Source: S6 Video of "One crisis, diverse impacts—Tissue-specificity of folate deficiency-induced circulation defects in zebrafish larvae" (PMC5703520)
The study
The authors use a transgenic zebrafish line, Tg(hsp:EGFP-γGH), in which heat shock switches on γ-glutamylhydrolase fused to EGFP. The enzyme converts folate polyglutamates to monoglutamates, which leave the cell, so the embryo becomes folate deficient. They ask how this affects development of the circulation system.

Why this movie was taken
It is part of the basic description of the heart region in living larvae. It shows one folate-deficient larva at 3 days post fertilization, mounted in 3% methyl cellulose, in dorsal view with anterior to the right. A matching movie (S5) shows a control larva. Single panel, transmitted light, no fluorescent marker shown; colours are those of the tissue itself. In the methods, embryos were heat-shocked at 9 and 24 hours post fertilization, and heart recordings were made on a stereomicroscope with a digital camera at 60 frames per second; whether this file plays at that rate is not stated. No clock or scale bar is visible in the frames supplied.

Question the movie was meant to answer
What do the cardiac chamber and the pericardial chamber around it look like, in shape, size and motion, in a folate-deficient larva seen from this side?

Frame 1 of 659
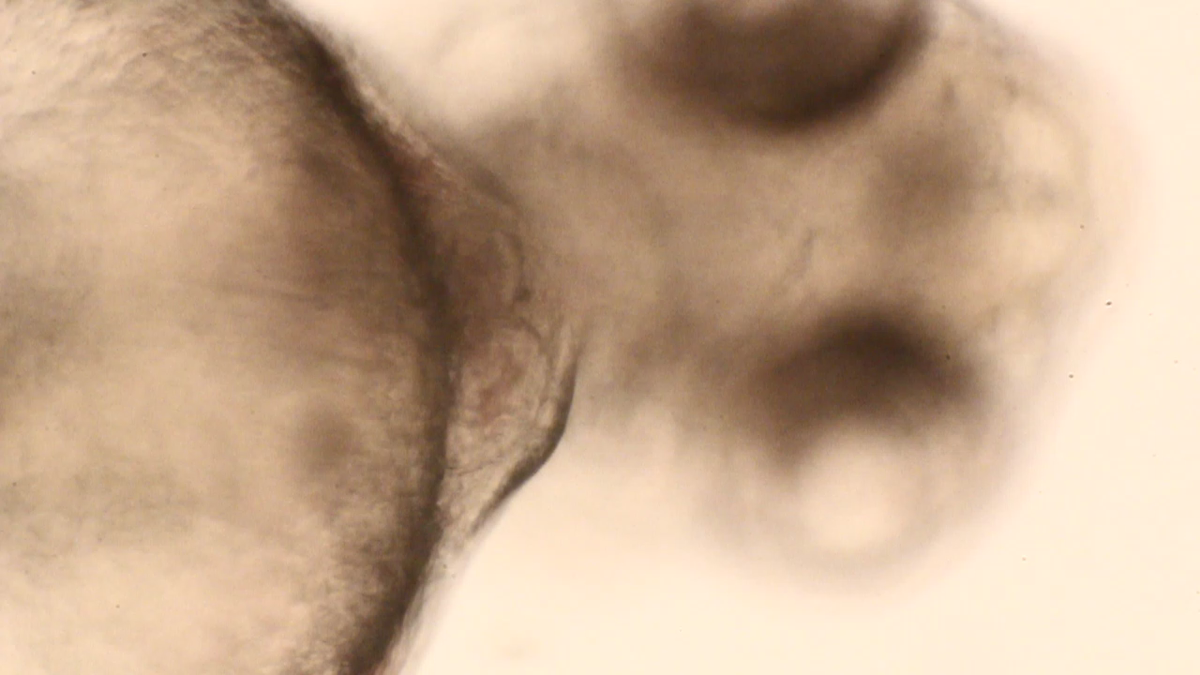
The heart of this 3-day larva lies between yolk and head, inside a thin-walled, fluid-filled pericardial sac. In a normal larva at this age, venous blood crosses the yolk into the thin-walled atrium on the left. It then passes through the atrioventricular canal into the thicker ventricle on the right and leaves through the outflow tract toward the gill arches. Folate carries one-carbon units for nucleotide synthesis and methylation, so depleting it from 9 hours onward could limit proliferating blood and cardiac progenitors, or disturb looping; blocking folate metabolism with methotrexate leaves zebrafish hearts linear or incompletely looped (PMC3410756).

Here two compartments are wedged against the front of a bulky yolk. The view is described as dorsal, but no trunk or hindbrain overlies yolk or heart, so we are probably looking from the belly, which puts the clear, open side of the sac on the larva's left. The reddish blood lying in that left pocket is then probably in the atrium. The rounder, browner chamber toward the midline, with a curved double contour and little blood, is probably the ventricle, as expected for normal looping seen from the belly (PMC11943173). The tint shows that haemoglobin-carrying erythrocytes have formed and reached the heart. One frame cannot show beating, flow or swelling.

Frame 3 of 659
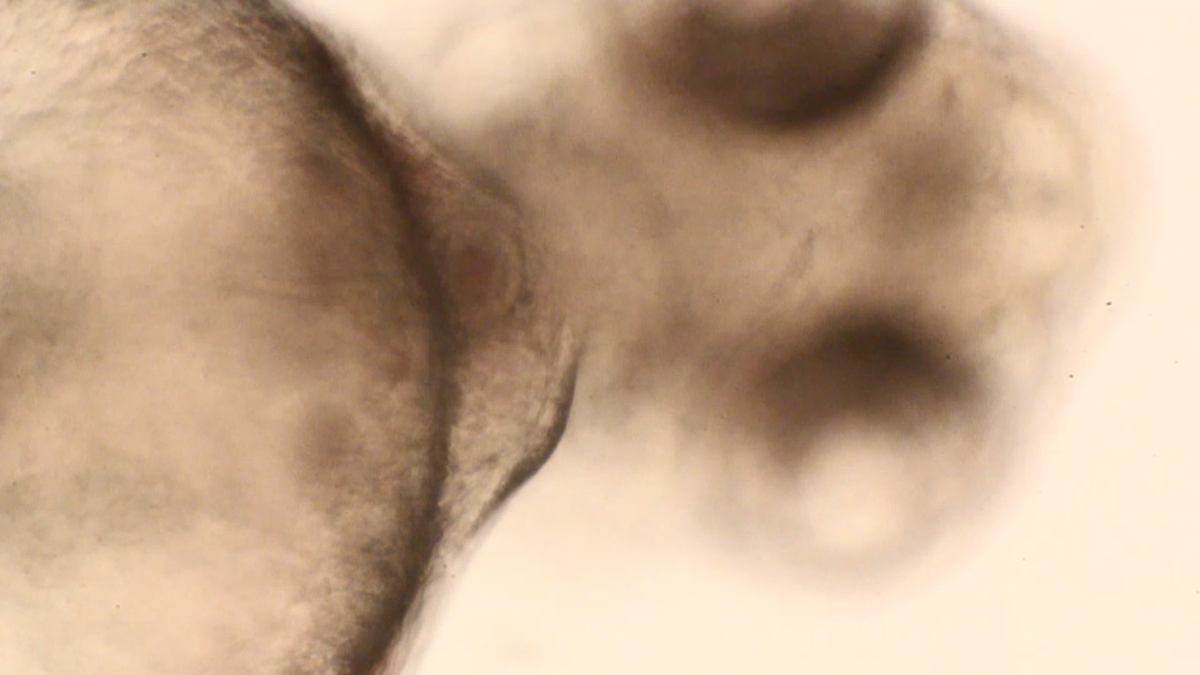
The atrium has contracted and passed its blood to the ventricle. The erythrocytes that lay in the pocket on the larva's left have almost gone, leaving it pale, while the midline chamber now holds a reddish pool inside its curved wall. This fits atrial systole with ventricular filling: the impulse reaches the atrium first and is delayed at the atrioventricular canal, so the ventricle stays relaxed and receives the blood. Despite folate depletion, the myocardium still contracts and blood still moves.

One chamber empties as its neighbour reddens, so transfer across the canal is the simplest reading, although no single cell can be followed through it and valve closure cannot be judged. The dark tissue between the chambers has spread toward the pocket, probably as the ventricle swells. The pericardial wall and yolk front barely move, so the change is confined to the heart within its sac.

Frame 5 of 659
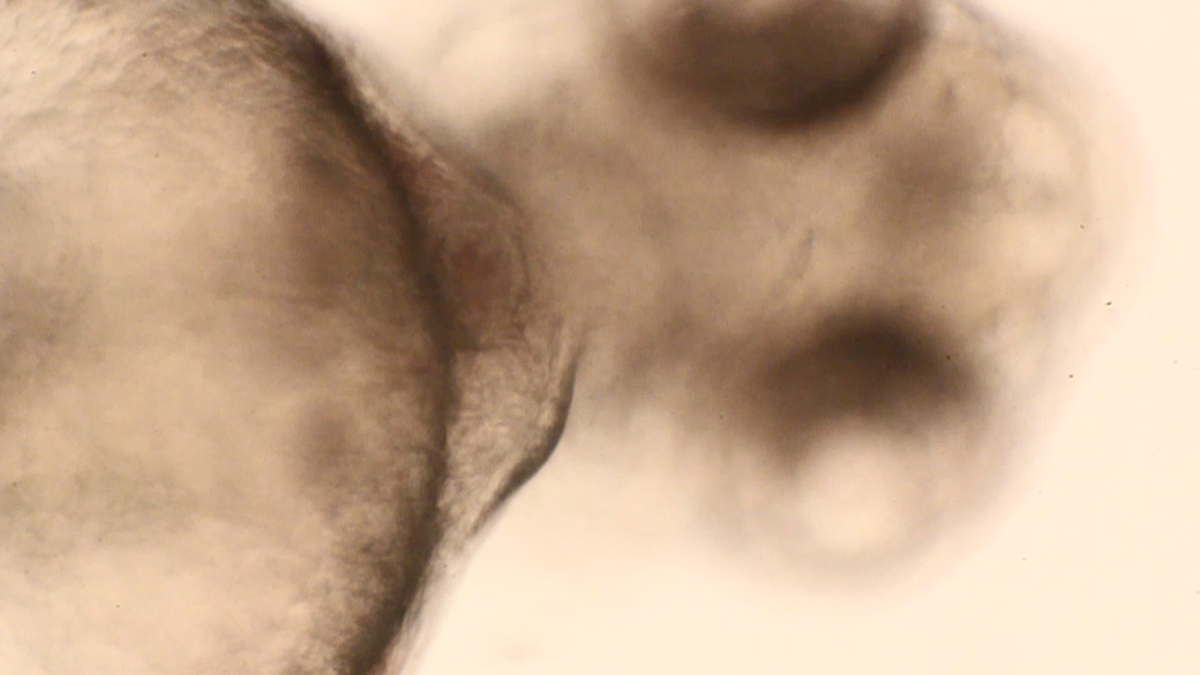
The ventricle is completing its filling while the atrium stays empty. The ventricular erythrocyte pool has become denser and redder, and the chamber's edge toward the larva's left stands out sharply against a pocket that no longer holds blood. A filling ventricle would push its relaxed wall outward in this way, although movement of the heart through the focal plane could add to it.

The pale pocket, seen through granular skin, is the place the blood-filled atrium has just vacated. What remains there is probably clear pericardial fluid around a collapsed, transparent atrial wall, so the space is partly a consequence of the beat, and its size here cannot by itself indicate oedema. A reddish streak remains where the yolk meets the sac on the larva's right. It is probably blood in a venous path, perhaps the right common cardinal vein, rather than part of the chamber that has just emptied. The outer pericardial wall stays nearly fixed.

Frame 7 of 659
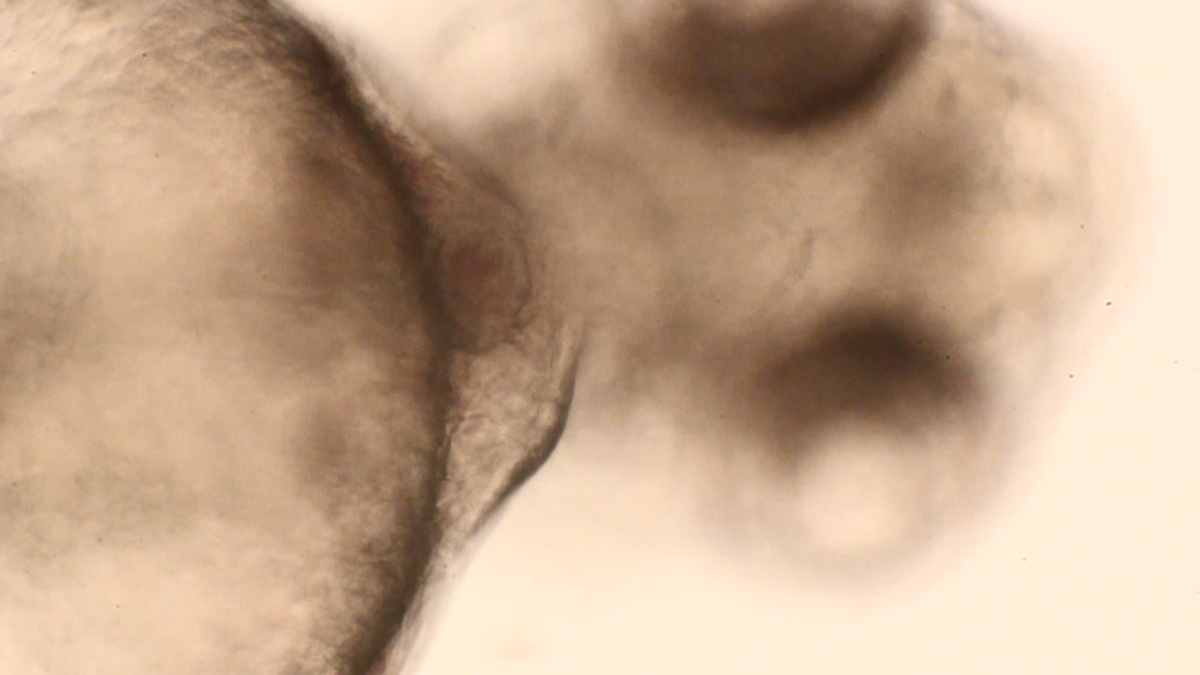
The ventricle is full and has not yet begun to eject. Its erythrocyte pool is as red as before and well defined, a paler rim now separates it from the curved front wall, and the chamber's edge toward the larva's left remains spread against the clear pocket. This pause between the end of atrial emptying and visible ventricular squeezing fits late diastole, or the very start of contraction before blood leaves.

The pale rim could be myocardium, myocardium lined with cardiac jelly, or cell-free plasma around the pooled cells. A wall layer would fit the thicker ventricle, but one look cannot separate these. The pocket on the left remains free of reddish blood, so the atrium has not visibly refilled there. Fine folds in the tissue over the clear space have shifted while the outer pericardial wall holds its shape, probably because the moving heart tugs on the sac's lining.

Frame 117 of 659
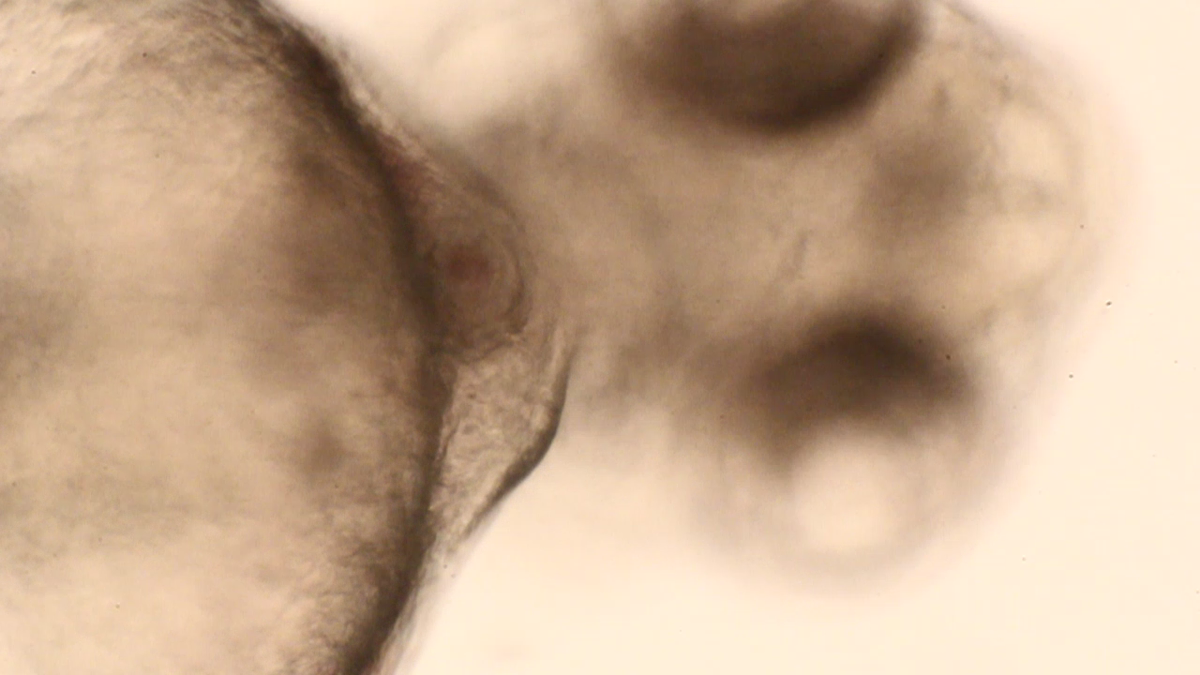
The heart keeps a regular two-step beat, and about five beats have passed since the last look. In each, reddish blood swells briefly into the left pocket, then disappears as the midline chamber reddens, and the midline chamber then pales before the pocket fills again. This is the order atrium, ventricle, ejection, and it makes the midline chamber the ventricle with good confidence. The blood is now in the ventricle as a dense core.

The ventricle does not keep this core throughout. In the preceding beat it faded to a faint brownish trace (frames 103–105) just before the pocket filled at frame 107, so ejection looks substantial, though blood moving out of focus could exaggerate it.

A broad pale rim with a fine double contour returns around the core in successive beats. This favours a real wall layer, probably myocardium with some cardiac jelly inside it, over a transient plasma layer. The pericardial wall keeps its shape, showing no progressive swelling over this interval.

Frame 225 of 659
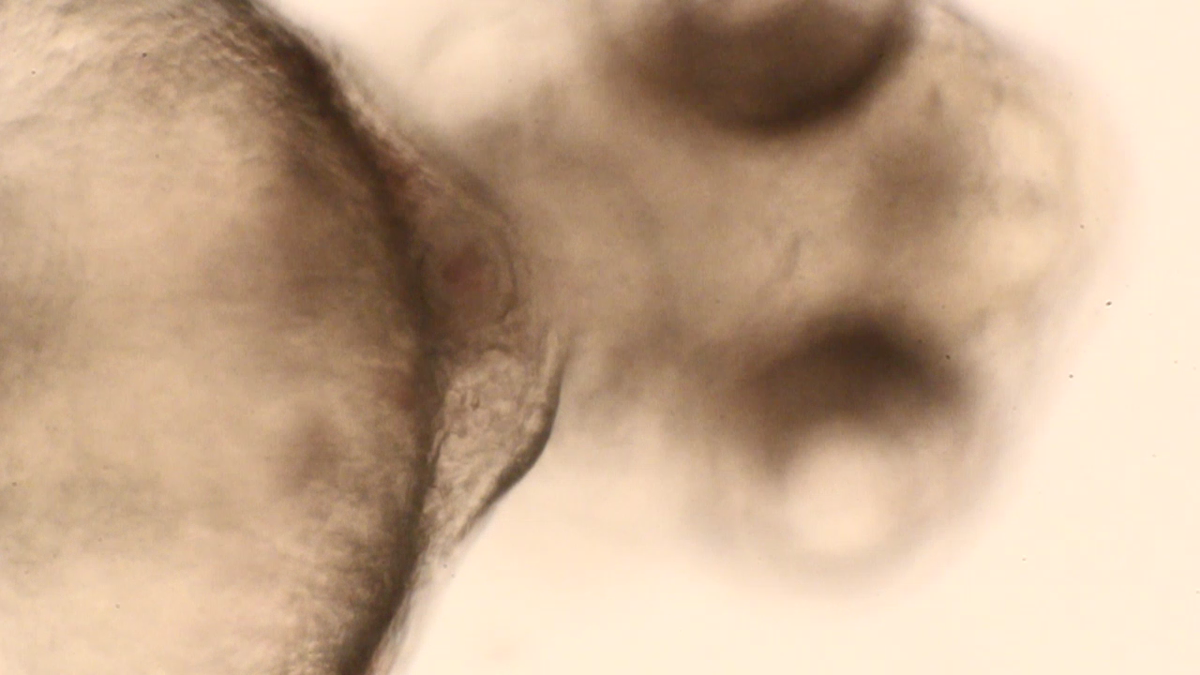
The heart is still beating with the same form and order, so this shows sustained pumping rather than remodelling. The ventricle is full here, with a dense erythrocyte core inside the pale rim. Its edge toward the larva's left spread as it filled (frames 219–221), and the left pocket cleared as atrial blood left it.

A faint reddish patch lies over the yolk margin on the larva's left. It is probably blood returning to the atrium, part of which seems tucked against or behind the yolk front, since in an earlier beat a similar patch darkened there just before blood swelled into the pocket (frames 99–107). The atrium would then be refilling while the ventricle still holds blood, as expected of two chambers working in alternation.

One beat takes about 22 frames. If the file keeps the 60 frames per second of the recordings, that is about 2.8 beats per second, or 166 per minute, within the 120–180 per minute quoted for zebrafish (PMC8533103). Folate depletion would then not have slowed this heart noticeably.

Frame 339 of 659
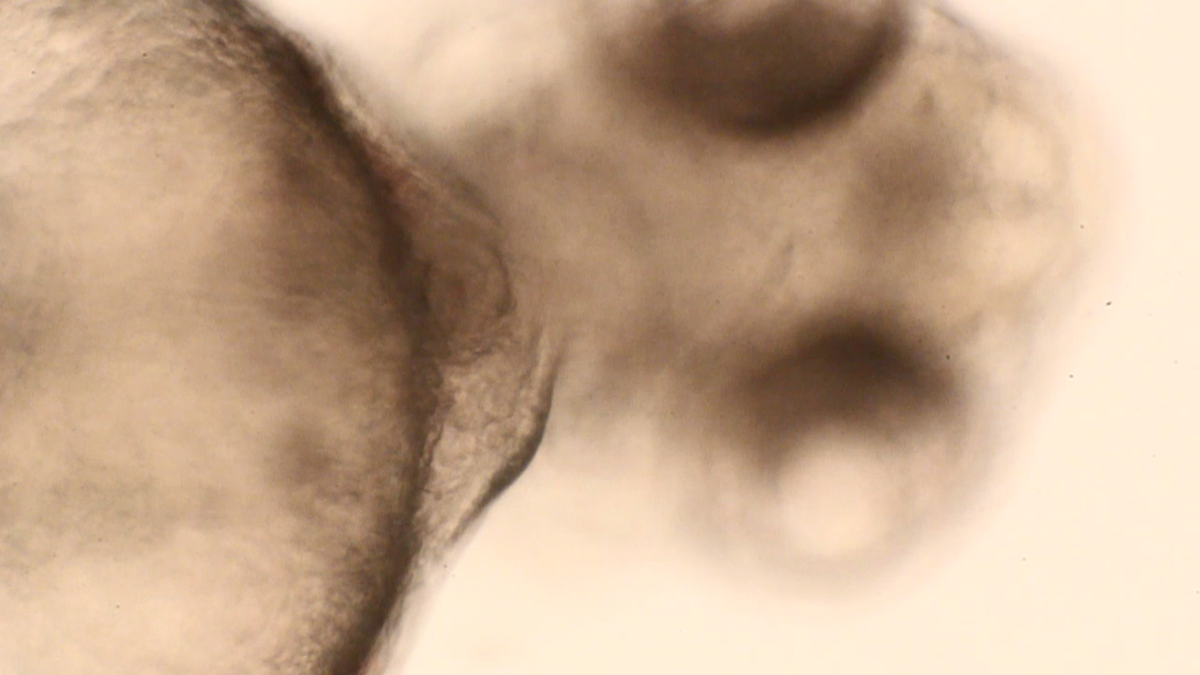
The ventricle is ejecting. Its pool of erythrocytes has gone from a broad, saturated patch to a small core and is now a faint brownish trace, still enclosed by the pale wall layer and its double contour. Inward squeezing of the myocardium, driving blood toward the outflow tract, is the simplest explanation, although blood moving out of focus could also weaken the tint. The paling is about as deep as in earlier beats, so stroke after stroke the chamber clears to a similar degree.

The left pocket stays free of blood as the ventricle pales, which argues against a large visible reflux into that part of the atrium. The yolk margin beside it is reddening, as expected if the atrium refills from the veins during ventricular systole. A small leak back through the canal is not excluded. The streak on the larva's right, where yolk meets sac, stays tinted, consistent with steady venous return.

The pericardial outline keeps its shape. Pumping is sustained with no visible fluid accumulation, which does not exclude mild oedema already present.

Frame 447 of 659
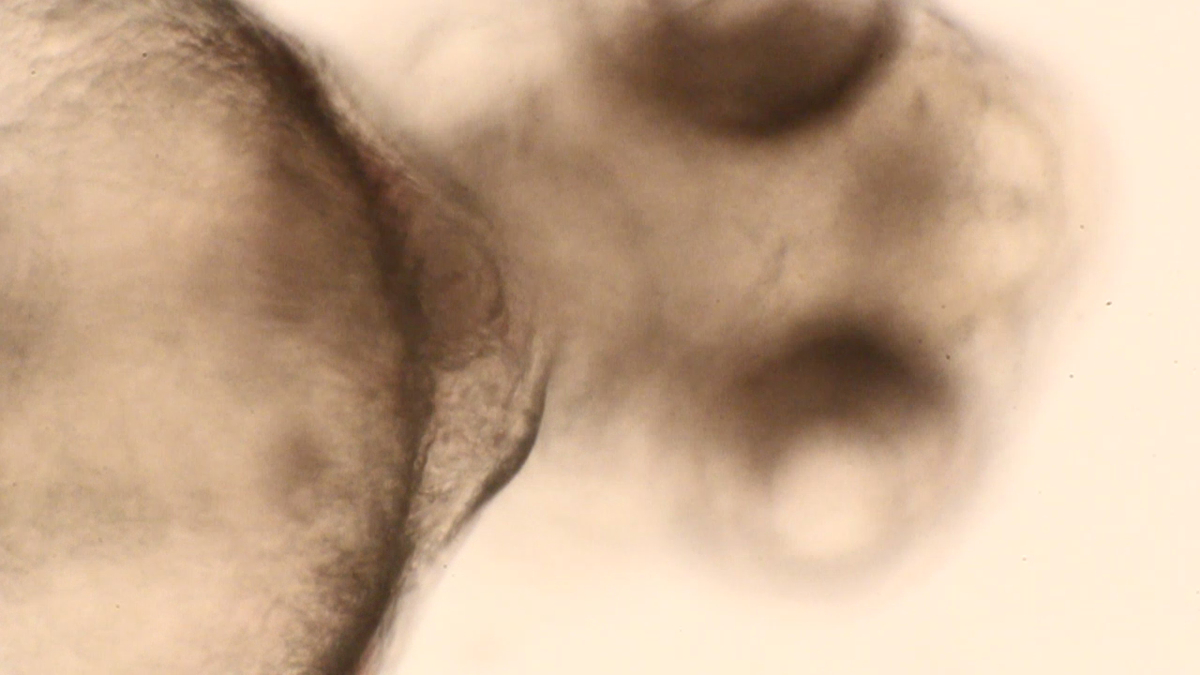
The heart is still pumping as before, and the ventricle is again partway through ejection. Within this beat its erythrocytes go from a broad, saturated patch to a compact core inside a wide pale rim, and the core is now softening and fading. The rim looks broad when the core is small. A contracting wall would do this, as shortening myocardium thickens and presses any cardiac jelly inward.

The chamber's outer contour moves little while the core shrinks, so much of the visible emptying is inward closure of the lumen rather than withdrawal of the whole chamber. Blood leaving the focal plane could contribute. The left pocket is clear at this stage, as in earlier beats: atrial blood crossed at frames 433–437, and the pocket has not visibly received any back as the ventricle pales. That is the pattern of one-way transfer, without proving that the valve is competent.

The streak on the larva's right, at the yolk margin, stays red, so a venous path there holds blood throughout. The pericardial wall keeps its shape, with no progressive swelling.

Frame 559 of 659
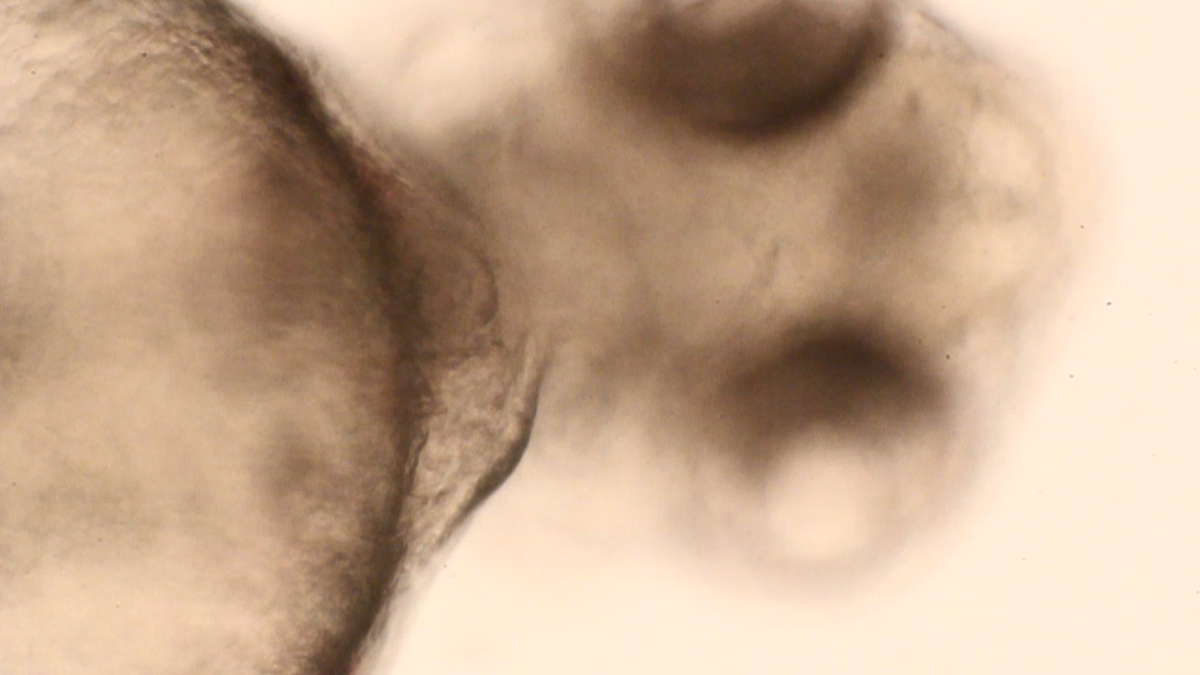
The heart is still pumping with the same order and rhythm, so folate depletion has not visibly led to failure within this recording. In this beat the ventricle's erythrocyte core has faded to a faint trace inside its double-contoured wall, marking the end of ejection.

The atrium is refilling at the same time. As the ventricular core pales, a reddish edge at the yolk's front margin on the larva's left darkens and begins to bulge into the clear pocket. In earlier beats a similar patch preceded the swelling of blood into that pocket, so it is most simply the front of the atrium filling with venous blood, rather than a separate vein. The delay between ventricular paling and this swelling also matters: the blood does not simply slide from one chamber back to the other, so return from the veins explains the refill better than reflux. Flow in the veins themselves is not resolved.

The pericardial sac keeps its shape and clear space. Because the whole larva drifts slowly, small displacements of its outer wall do not show swelling.

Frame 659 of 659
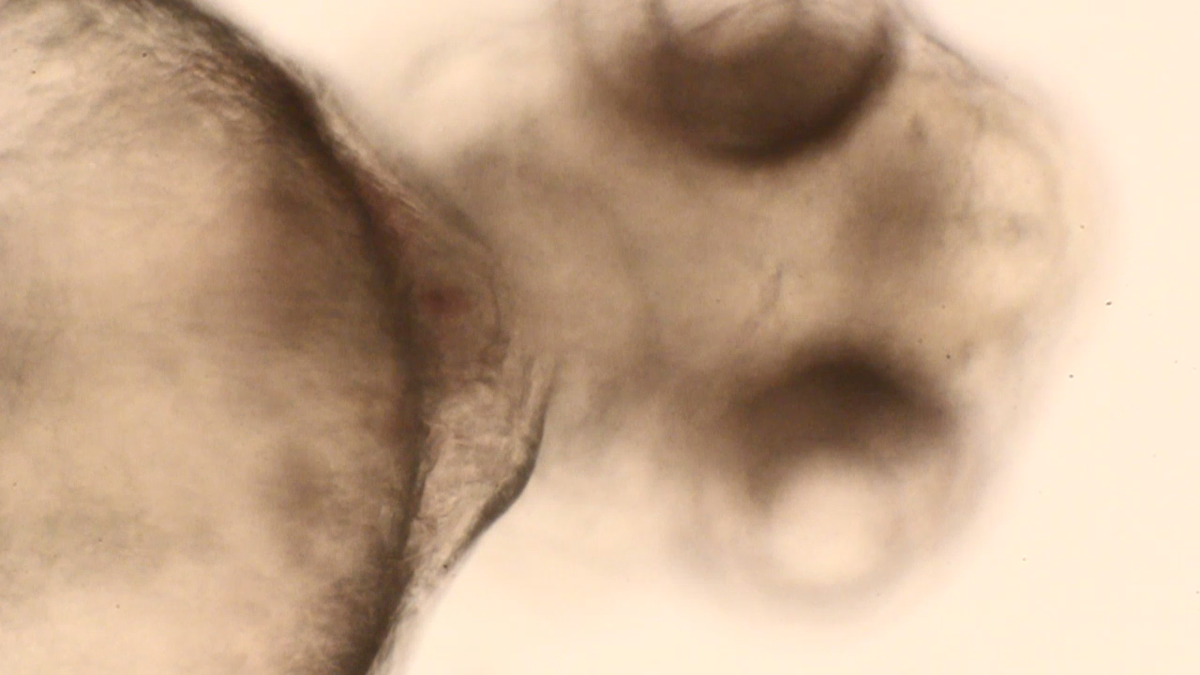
The heart is still pumping at the end of the recording, and the last beat shows the whole transfer. Blood gathers at the yolk margin on the larva's left while the ventricle is pale (frames 645–649), swells into the left pocket as the atrium fills (frame 651), moves toward the canal (frame 653), and then appears as a compact core in the ventricle, where it stays to the last frame. The pocket clears as the core appears, so atrial contraction filling the ventricle is the best reading, in the same order as at the start. No single cells are seen crossing, so valve function stays unresolved.

About 30 beats have passed at an almost constant 22-frame spacing, which is a regular rhythm with every atrial filling followed by a ventricular one. I see no dropped beats and no sign of block at the canal.

The larva shifts abruptly in the last few frames, and the sac moves with it without swelling. Whether its size or the chambers' shape is abnormal needs the control.

